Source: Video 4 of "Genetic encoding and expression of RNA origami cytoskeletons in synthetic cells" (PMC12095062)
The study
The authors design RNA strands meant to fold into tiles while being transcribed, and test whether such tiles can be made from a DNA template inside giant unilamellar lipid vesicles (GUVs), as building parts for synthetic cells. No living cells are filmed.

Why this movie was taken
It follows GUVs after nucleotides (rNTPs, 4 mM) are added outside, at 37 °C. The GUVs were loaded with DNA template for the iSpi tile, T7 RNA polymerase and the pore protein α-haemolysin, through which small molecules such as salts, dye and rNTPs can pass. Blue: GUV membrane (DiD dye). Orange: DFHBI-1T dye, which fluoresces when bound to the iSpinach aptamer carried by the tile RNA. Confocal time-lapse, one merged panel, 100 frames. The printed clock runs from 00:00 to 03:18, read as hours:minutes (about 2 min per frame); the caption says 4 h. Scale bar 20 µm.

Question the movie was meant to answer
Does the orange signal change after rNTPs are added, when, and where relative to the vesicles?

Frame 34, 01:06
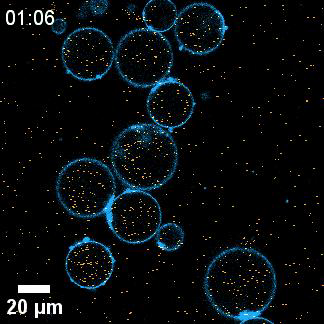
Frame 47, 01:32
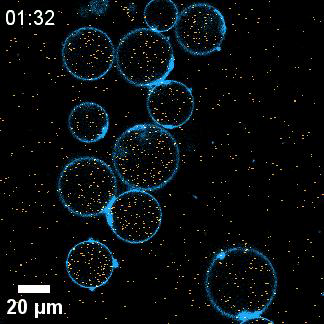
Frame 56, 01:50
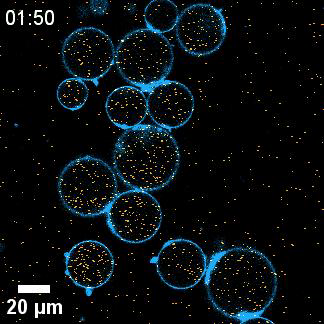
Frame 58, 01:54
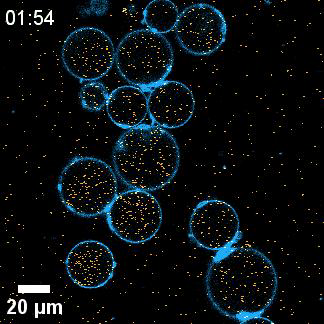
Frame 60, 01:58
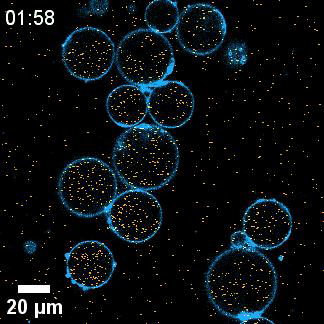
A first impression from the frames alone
Nearly silent vesicles share the bath, and one touches or nearly touches productive neighbours without gaining signal. Seen: the docked vesicle stays near the medium's level for over two hours while its neighbours fill with DFHBI-1T signal. The passing 28 µm vesicle holds only two to three times the medium's signal. Inference: these are chance internal controls. They argue that free dye, enclosure or drift in detector gain does not create the lumen signal, and that RNA does not measurably pass between adjacent vesicles. They probably lack pores, polymerase or template, and each cause would mean a different failure in building such synthetic cells.

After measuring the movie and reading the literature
A silent vesicle beside RNA-making neighbours
One of 12 tracked lipid vesicles touches or nearly touches two vesicles that fill with glowing RNA, yet stays about as dark as the surrounding liquid for over two hours; the paper already says that chance loading makes vesicles differ in this way.

Vesicles loaded with template, polymerase and pores make glowing RNA once nucleotides arrive. The first reader noticed one small vesicle at the top of the field that seems not to take part, and another drifting past with little signal. Both are there, but the cause is untested: the files hold no z-stack, no tracer and no label for the loaded parts.

Of 12 tracked vesicles, 11 rise and one does not. From 01:04 to 03:18 the docked vesicle holds 0.5-1.2% orange pixels, with a bath-subtracted slope of -0.09 ± 0.11 %/h; its two neighbours gain 1.8-2.0 %/h. At the end it reads 1.2 times bath, the others 5.8-13.5 times. Threshold choice does not matter, and mean red without a threshold gives the same split. Its ring is as sharp as its neighbours', and windows of its size in three other vesicles still read 5.6-6.6%, so neither focus nor size explains it. It is not exactly at bath: 272 dots against 237 expected, P = 0.014. That excess shrinks towards the centre, as membrane spill would, but a faint constant signal stays possible.

The passing 28 µm vesicle is weak, not silent, at 2.25 times bath; a same-sized vesicle on a similar path reads 5.6 times.

Of five other movies, one has a clearly silent vesicle beside an expressing one, Video 9. In Videos 1 and 3 a vesicle fails to gain but lies well above bath, and Video 1 is confounded by membrane haze. Videos 2 and 5 cannot test it.

The interpretation is partly right. The vesicle rules out a global gain change, as the bath already does. It tests free dye plus enclosure only if dye entered it, which was not measured. For this one vesicle, gain from its neighbours is below about 7% of their rise (inference), as two closed bilayers predict. A lasting leak would look the same as missing parts.

The paper names chance encapsulation of polymerase, template or nanopores and excluded empty vesicles from nanotube analyses. Fig. 5b averages six vesicles from this movie, and S28's non-expressing vesicles were given no nucleotides. In Fig. S8 no vesicle of 15 looks silent after nucleotides, so silence may be uncommon. Variation between vesicles is well described elsewhere.

I conclude that this is a useful internal control, ordinary and already explained in kind.

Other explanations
1. Vesicle leaky or ruptured, so RNA or template escapes: about 6%. Near-bath level fits; a round closed ring speaks only weakly against a lasting leak. Untested.
2. Section mostly outside the lumen or out of focus: about 3%. Against: sharp ring, dark lumen in blue, stable radius 16-17 px in the frames listed. No z-stack.
3. Small size or optical blur: about 2%. Against: matched 12 px windows stay at 5.6-6.6% in 3 of 3 vesicles.
4. Noise or display scaling: about 1%. Threshold-free mean red gives the same answer, though display clipping before export could hide weak signal in all vesicles.
Passing vesicle: weak expression (about 90%); its history before frame 76 is unknown.

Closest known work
PMC12095062 (source, opened) is nearest: same experiment, same cause stated, a silent neighbour shown in Video 9. Left over: only this vesicle's time course and a transfer bound from one vesicle.
PMC13500459 (opened): transcription in GUVs with large encapsulation heterogeneity and GUV-to-GUV variability; differs in counting single DNA and RNA molecules.
PMC10367129 (opened): YFP output of liposomes varies over an order of magnitude, no strong link to size; differs in protein output and flow imaging.
PMC10838264 (opened, a check, no matching passage): not used.
PMC3434441 (abstract opening only): entrapment statistics in liposomes.

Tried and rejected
Neighbour-facing enrichment: 0.92 against 0.85%, none. Bath gradient around vesicles as a sign of leaked RNA: 0.95% within 8 px against 0.85% far away late, 0.62 against 0.56% early; a small excess that membrane spill could give. The bath itself rises about 65% (0.56 to 0.93%), unlike the flat bath of Fig. 5b; cause unknown. Exclusion of bath dye at frames 48-49: 1 dot against 5.5, P = 0.03, too few. Video 1 as a clean repeat: withdrawn because orange follows membrane haze. Detections at (113,79), a gap between membranes, and at frame 82 (43,301), on the scale bar, were discarded.

